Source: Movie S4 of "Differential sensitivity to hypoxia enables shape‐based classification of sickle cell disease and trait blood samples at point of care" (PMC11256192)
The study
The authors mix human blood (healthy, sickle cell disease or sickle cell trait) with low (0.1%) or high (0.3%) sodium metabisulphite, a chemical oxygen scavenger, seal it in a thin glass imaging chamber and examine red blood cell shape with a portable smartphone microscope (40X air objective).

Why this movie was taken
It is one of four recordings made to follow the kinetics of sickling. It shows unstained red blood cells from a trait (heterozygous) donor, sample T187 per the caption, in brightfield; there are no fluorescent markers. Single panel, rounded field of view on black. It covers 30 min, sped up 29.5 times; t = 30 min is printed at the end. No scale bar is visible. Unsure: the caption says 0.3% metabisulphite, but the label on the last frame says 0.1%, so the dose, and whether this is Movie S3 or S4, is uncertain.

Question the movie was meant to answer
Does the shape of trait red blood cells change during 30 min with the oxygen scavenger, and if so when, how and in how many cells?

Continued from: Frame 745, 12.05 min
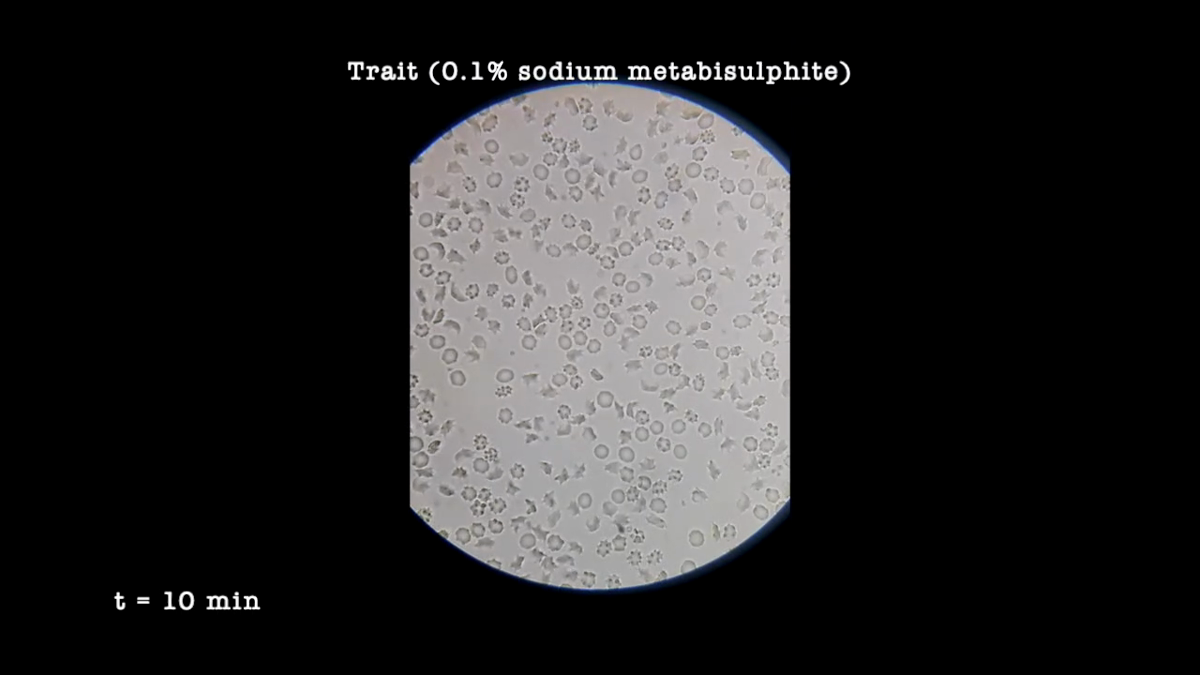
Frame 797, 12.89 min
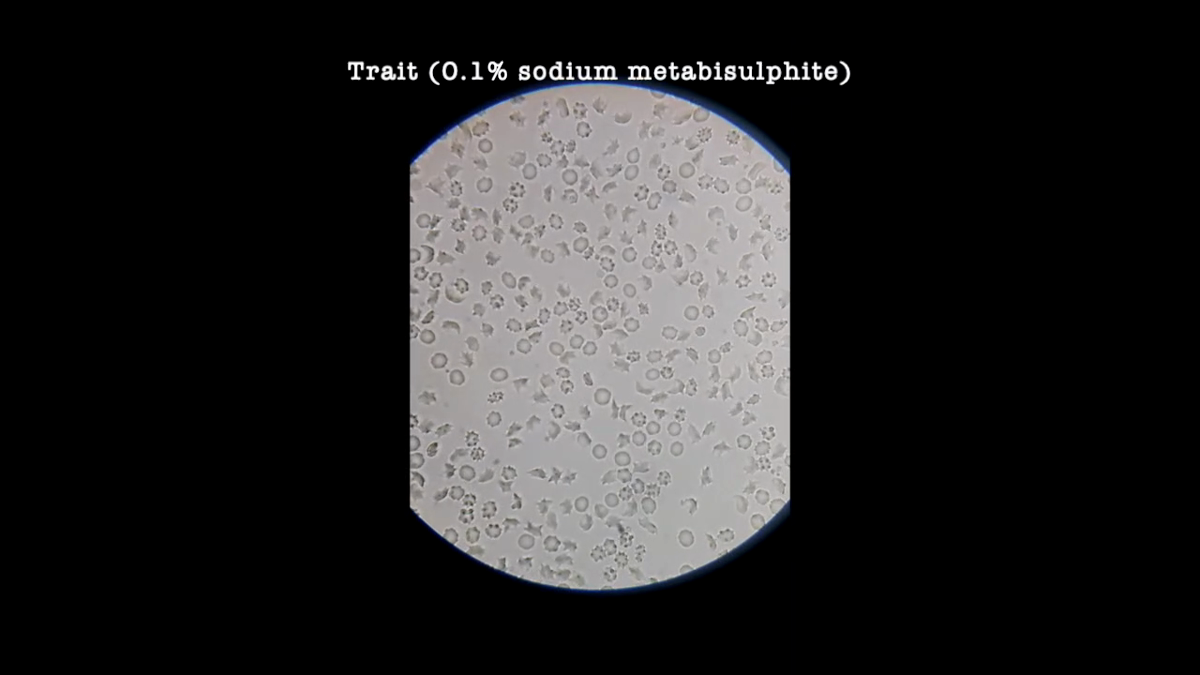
Haemoglobin S is still converting occasional cells, so the population is mixed but not static. In the upper left, an isolated studded echinocyte keeps its even bumps until about 12.4 min, then within seconds turns dark, flat and angular, and goes on sharpening. In the upper right, a crenated disc becomes a slim, pointed cell between about 12.6 and 12.8 min while the smooth disc beside it stays round. Both keep their new shapes, as expected if fibres nucleated in them after a longer delay than in most.

About half the cells are now sickled. Crescents and many-pointed cells keep their outlines as they drift, as expected if a stiff haemoglobin S scaffold persists inside them, and some touching pointed cells slide apart, so they are not firmly stuck together. A slim, rod-like cell turns through a large angle without changing shape. It may hold aligned fibres, but a disc on edge could look the same.

Smooth discs and evenly studded echinocytes persist among the sickled cells. Conversion has probably slowed as the most susceptible cells are used up, though under a minute of observation cannot establish a plateau.

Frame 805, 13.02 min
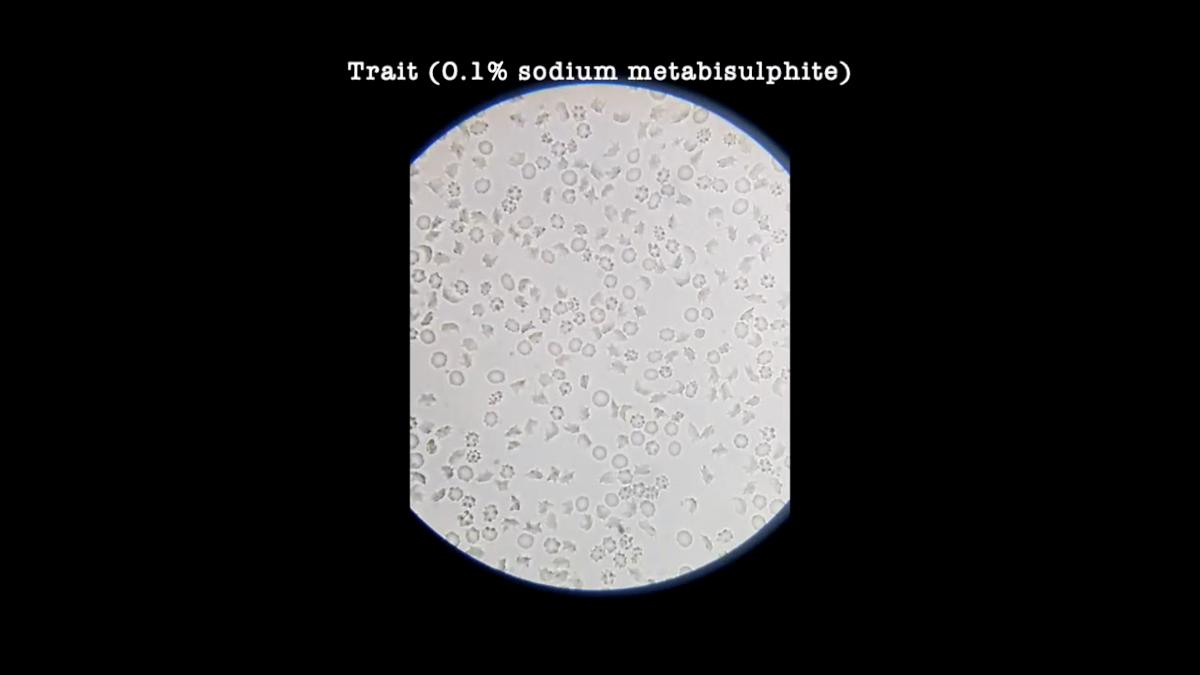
The population stays mixed over these eight seconds, and I find no convincing new sickling: crescents and many-pointed cells drift and turn slightly without rounding up, while smooth discs and evenly studded echinocytes persist beside them. A small studded echinocyte at the edge of the group of discs below the centre looks flatter and narrower by the end. It still carries distinct bumps along one side and has no long points, so it is probably tumbling rather than sickling. The adjacent discs do not change.

So short a quiet spell says little, because conversions are now spaced tens of seconds apart and each takes only seconds. The unsickled cells may still be in their delay, or may hold too little haemoglobin S to deform. All cells look paler because the exposure brightens, so this does not indicate haemoglobin loss or lysis.

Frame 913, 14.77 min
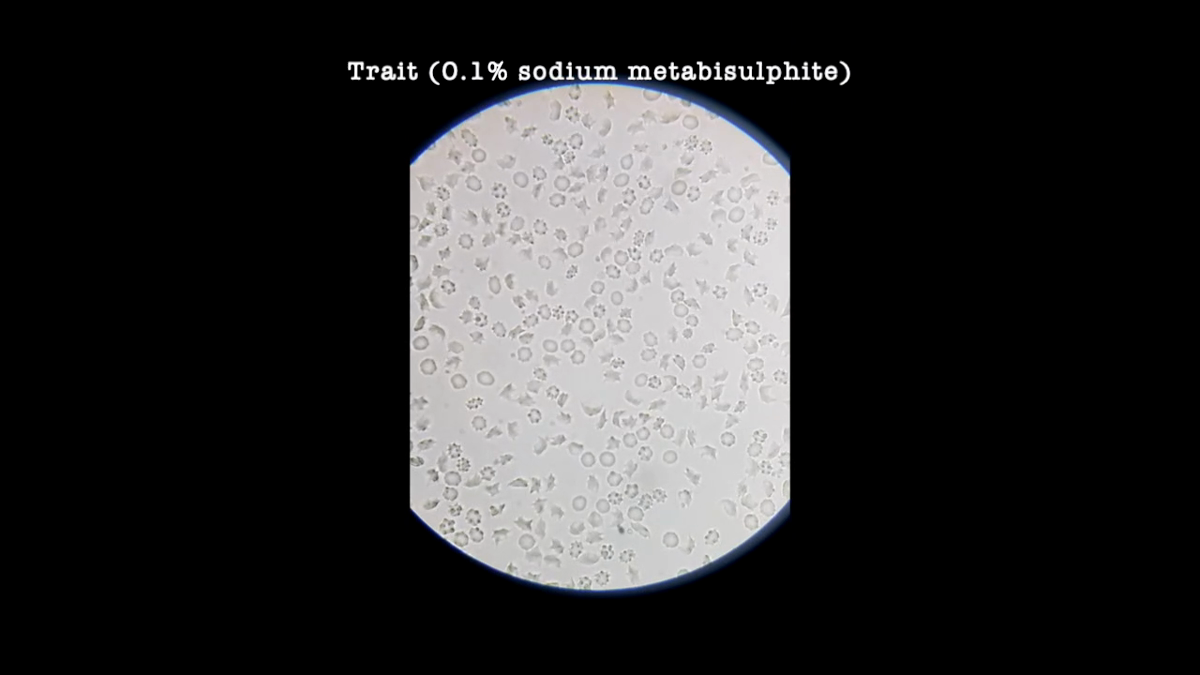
Haemoglobin S is still polymerising in a few late cells, including smooth discs. A large, isolated disc in the sparse central area is round at 13.02 min, folded into a lens at 13.15 min, and a broad, boat-shaped crescent with pointed ends by about 13.2 min. It keeps that form through 14.77 min as it drifts. Such lasting points argue against a disc tipping on edge, and a few aligned fibre bundles could stretch the membrane this way. Beside it, a large studded echinocyte in the crowded group loses its even bumps at about 13.2 min and stays flat and jagged. A scalloped disc in the upper right does the same at about 14.1 min, becoming star-shaped within about four seconds.

This shows slowed rather than completed conversion: at least some remaining discs and echinocytes held enough haemoglobin S to sickle and were still in their delay. Nearby discs and many studded echinocytes stay unchanged, including three discs directly below the converted echinocyte. Existing crescents and many-pointed cells do not round up, as expected if oxygen stays low. The sickled share stays at about half or slightly more, with too few new conversions to shift that estimate.

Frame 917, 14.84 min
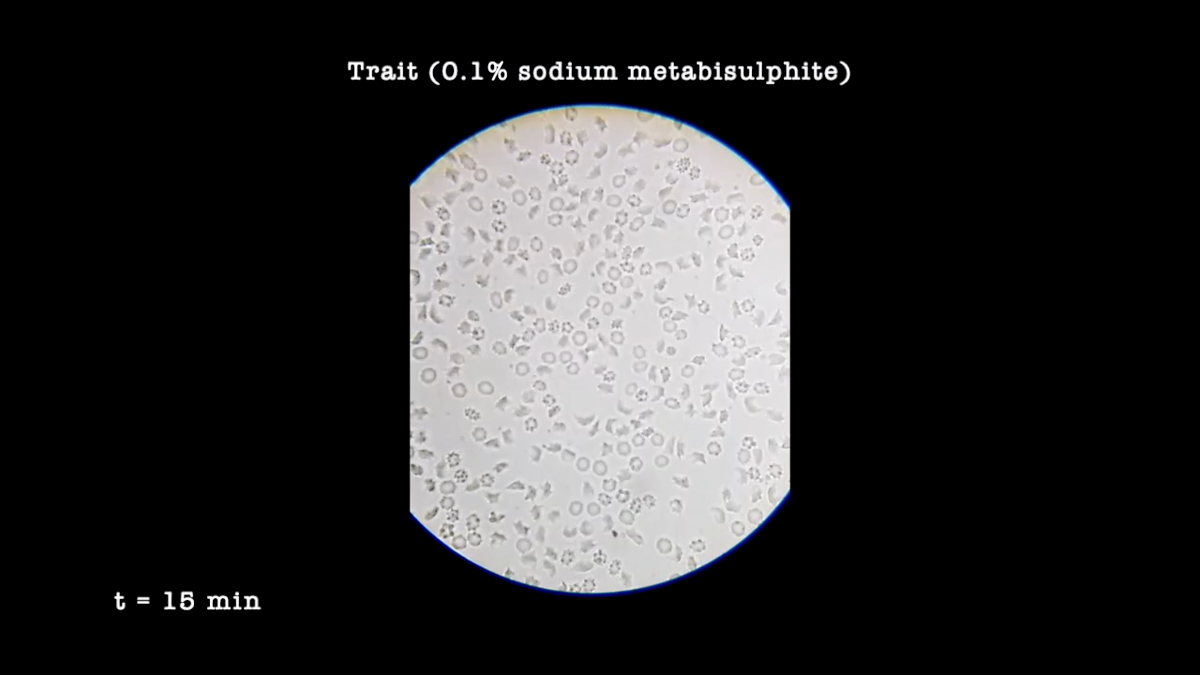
The red cell population holds its mixed state as the movie's clock reads 15 min, and I find no convincing new sickling. Despite a shift and refocus of the field, neighbouring cells keep the same arrangement and can be matched: crescents and many-pointed cells retain their overall shapes, smooth discs stay round, and strongly studded echinocytes keep their spicules. The boat-shaped cell that sickled late also stays pointed, which fits a persistent scaffold of haemoglobin S fibres under low oxygen.

Several mildly scalloped discs now look smoother, but their rims also thin and pale with the refocus, so this is not evidence of echinocytes recovering.

The sickled share is still about half or slightly more. Discs beside sickled cells probably contain less haemoglobin S, are less concentrated, or have not yet nucleated fibres.

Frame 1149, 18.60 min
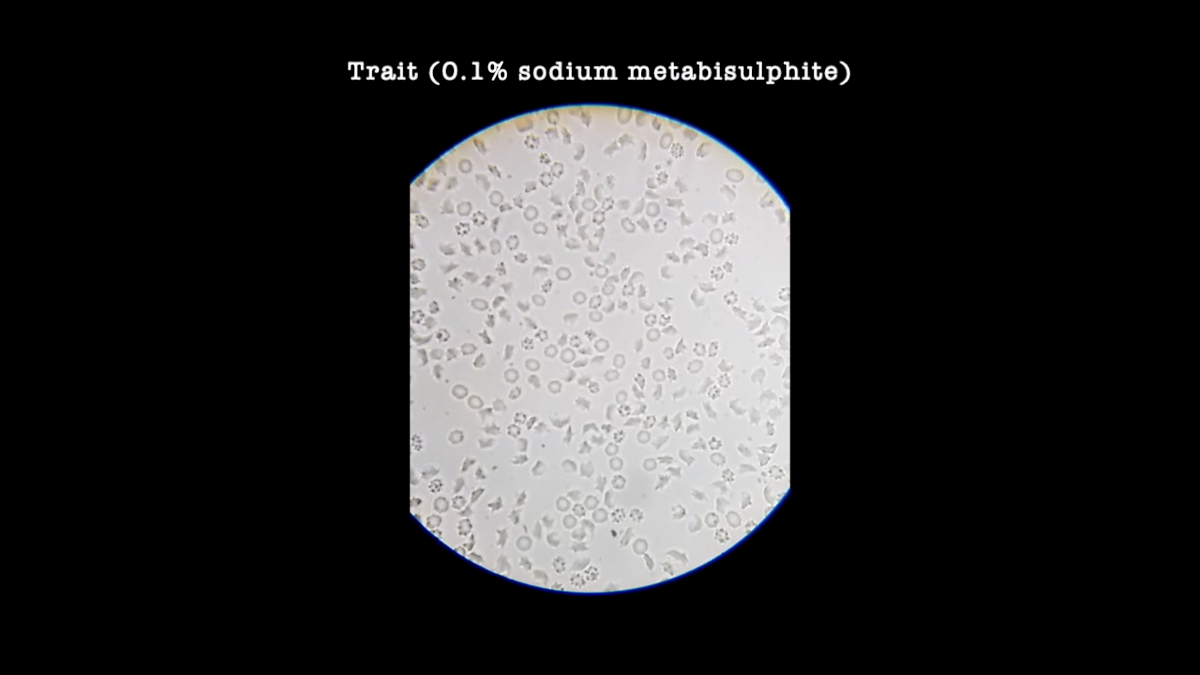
Haemoglobin S keeps converting single cells, slowly but steadily, over these nearly four minutes. A scalloped disc in the lower right becomes a crescent at about 15.1 min, and an oval disc in the upper half slowly hollows into one over roughly 20 seconds around 15.5 min. Two touching studded echinocytes above the centre then lose their spicules about 15 seconds apart, at 17.5 and 17.7 min, and a third, left of centre, turns into a slim pointed cell at about 17.8 min. All keep their new shapes. The close timing of the touching pair may be chance, since fibres are confined within each membrane.

Those already sickled drift, turn and bunch together below the centre without rounding up, as expected if haemoglobin S fibres persist at low oxygen. Two neighbouring discs in the sparse area left of centre drift together and end almost touching, both still round or slightly oval, and many studded echinocytes keep their spicules. They probably hold less haemoglobin S or less concentrated haemoglobin, or are still in a long delay, and their present shape cannot tell these apart.

The sickled share has crept up to nearly 60%, so this is a slow tail rather than a plateau.

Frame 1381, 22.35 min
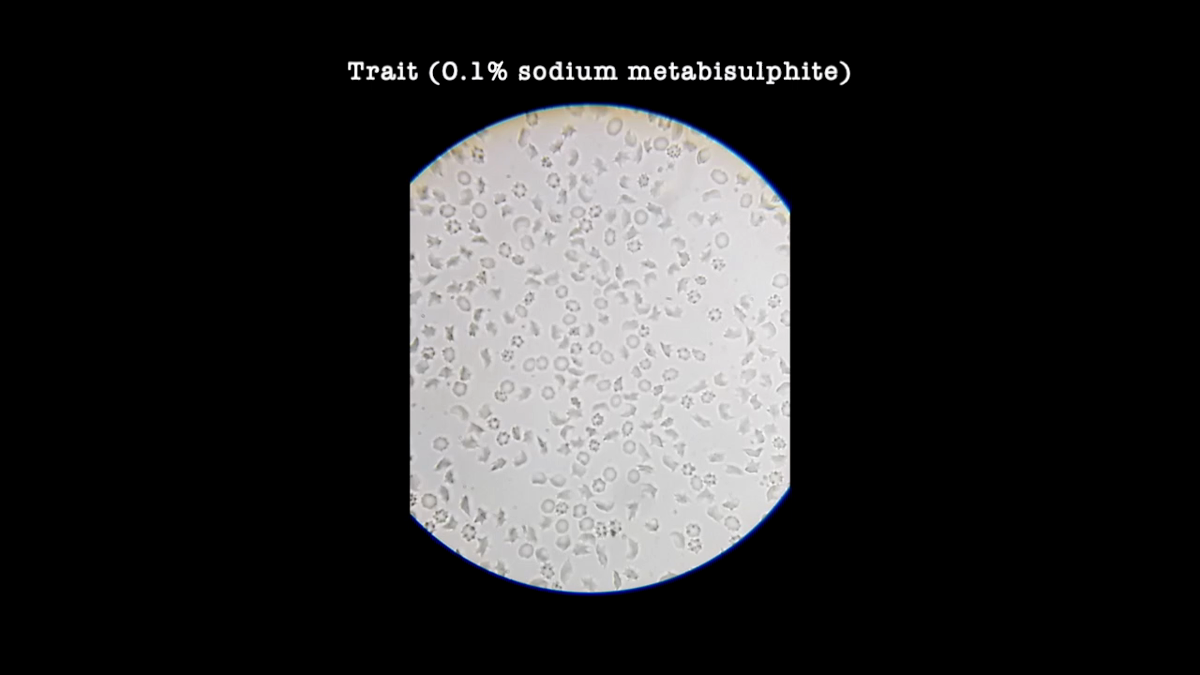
Haemoglobin S is still driving late conversions about 20 min in, at a rate of roughly two a minute among the cells that can be followed. At about 19.1 min one of the two touching discs left of centre folds into a curved crescent while its partner stays round. Another smooth disc near the lower edge becomes pointed at the same time, and a disc in the upper half follows at about 19.5 min. Studded echinocytes convert too, at about 20.2, 20.6 and 22.0 min. A smooth disc in the upper left stays round until about 20.9 min and then becomes a crescent with one side cut away, a form it keeps through 22.35 min. Their persistence makes tilt unlikely and suggests that fibres nucleated after an unusually long delay, then grew within seconds to tens of seconds.

A round outline is therefore no proof of resistance: several of these cells looked stable for many minutes first. Contact did not spread the change between the touching discs, as expected if fibres are confined within each membrane.

Other discs and studded echinocytes still hold their shapes, and no followed crescent rounds up. The sickled share is now about 60%, although drift exchanges cells at the margins. Survivors probably include both cells still in delay and cells with too little haemoglobin S to deform.

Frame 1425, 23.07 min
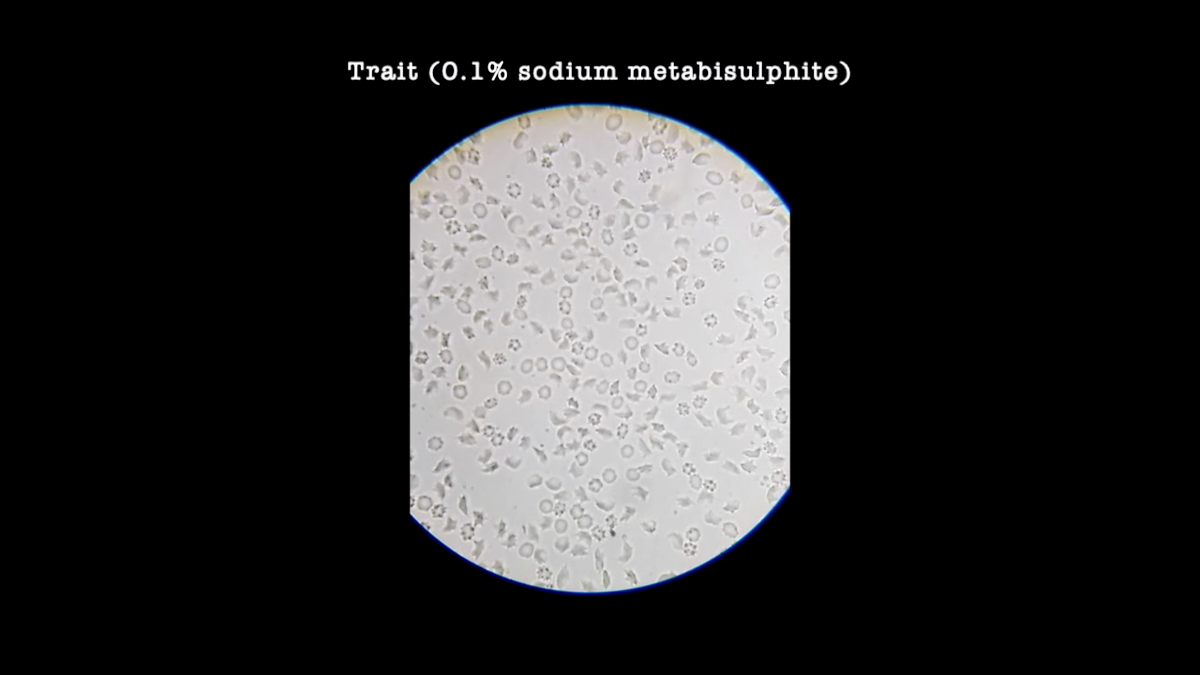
One more red cell sickles early in these roughly 43 seconds, continuing the slow tail. A crenated disc just below the large notched crescent in the upper left already looks smooth and pale at the start of the interval. By about 22.5 min it is a slim, curved, pointed cell, and it keeps that shape as it drifts. Haemoglobin S fibres probably erased its scalloped rim before stretching it. The rest of the interval is quiet. Three smooth discs in a row just left of centre drift slightly but stay round, and several studded echinocytes keep their spicules, so the membrane still appears to set their shape. Any haemoglobin S polymer inside these survivors is too sparse or too poorly aligned to override it.

Crescents and many-pointed cells shift and turn a little without rounding up, including the large notched crescent. This is expected of persistent fibres at low oxygen. Below the left side of the disc row, a disc and an echinocyte that had overlapped slide apart with their shapes intact, so at least this contact was loose. The sickled share stays at about 60%.

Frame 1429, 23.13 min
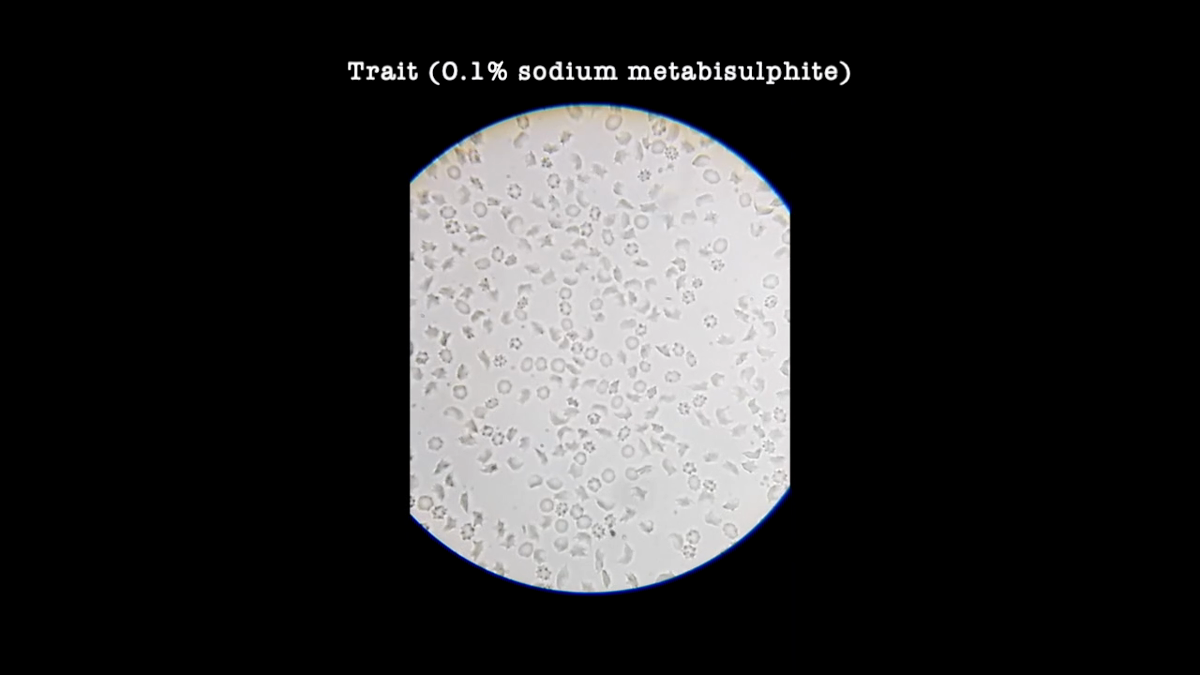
The red cells show no new sickling over these roughly four seconds. The interval matters because earlier conversions finished in about this time, and none is caught here. The three discs left of centre stay rounded, the first two with slightly angular rims. Studded echinocytes keep their spicules, and crescents and many-pointed cells turn slightly without rounding up, consistent with persistent haemoglobin S fibres.

Some discs resist even while touching sickled cells. The right-hand disc of the row borders a pointed cell, and a disc lower down overlaps a slim, rod-like one, yet neither changes. Fibres are confined within each membrane, so contact would not be expected to seed polymer in a neighbour.

Sickled cells outnumber the rest by about three to two, and the unsickled ones include both smooth discs and strongly studded echinocytes.

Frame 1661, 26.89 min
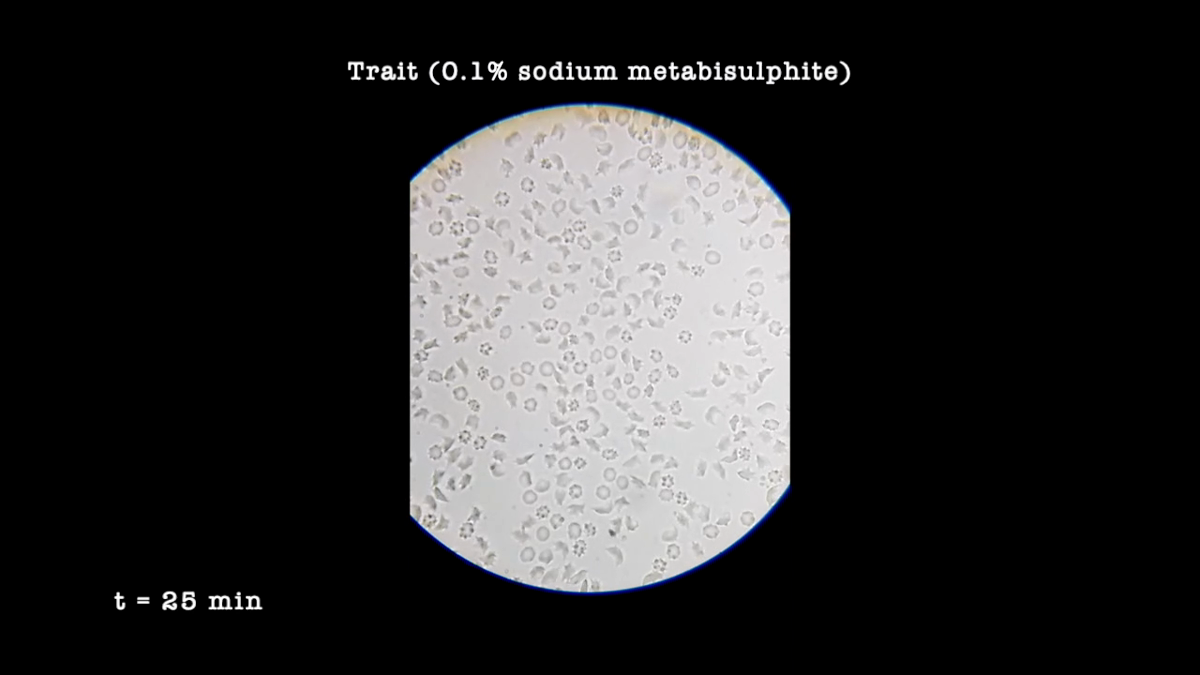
The red cells are close to a plateau as the movie passes its 25 min mark: over nearly four minutes I find no convincing new sickling among the cells that can be followed, although overlapping cells in the crowded centre could hide one or two. After roughly two conversions a minute around 19–22 min and one at about 22.5 min, this quiet stretch suggests few remaining cells are near the point of nucleation.

The survivors look robust. The row of discs left of centre loosens as it drifts, yet its members stay rounded, and two evenly studded echinocytes in the upper half drift together and keep their spicules. These cells probably carry too little, or too dilute, haemoglobin S to deform at the oxygen level reached, though a very long delay is still possible.

The large notched crescent in the upper left and other pointed cells do not round up, as expected if polymer persists. Sickled cells also bunch near the left margin, probably carried there by drift rather than adhesion. Their share remains about 60%.

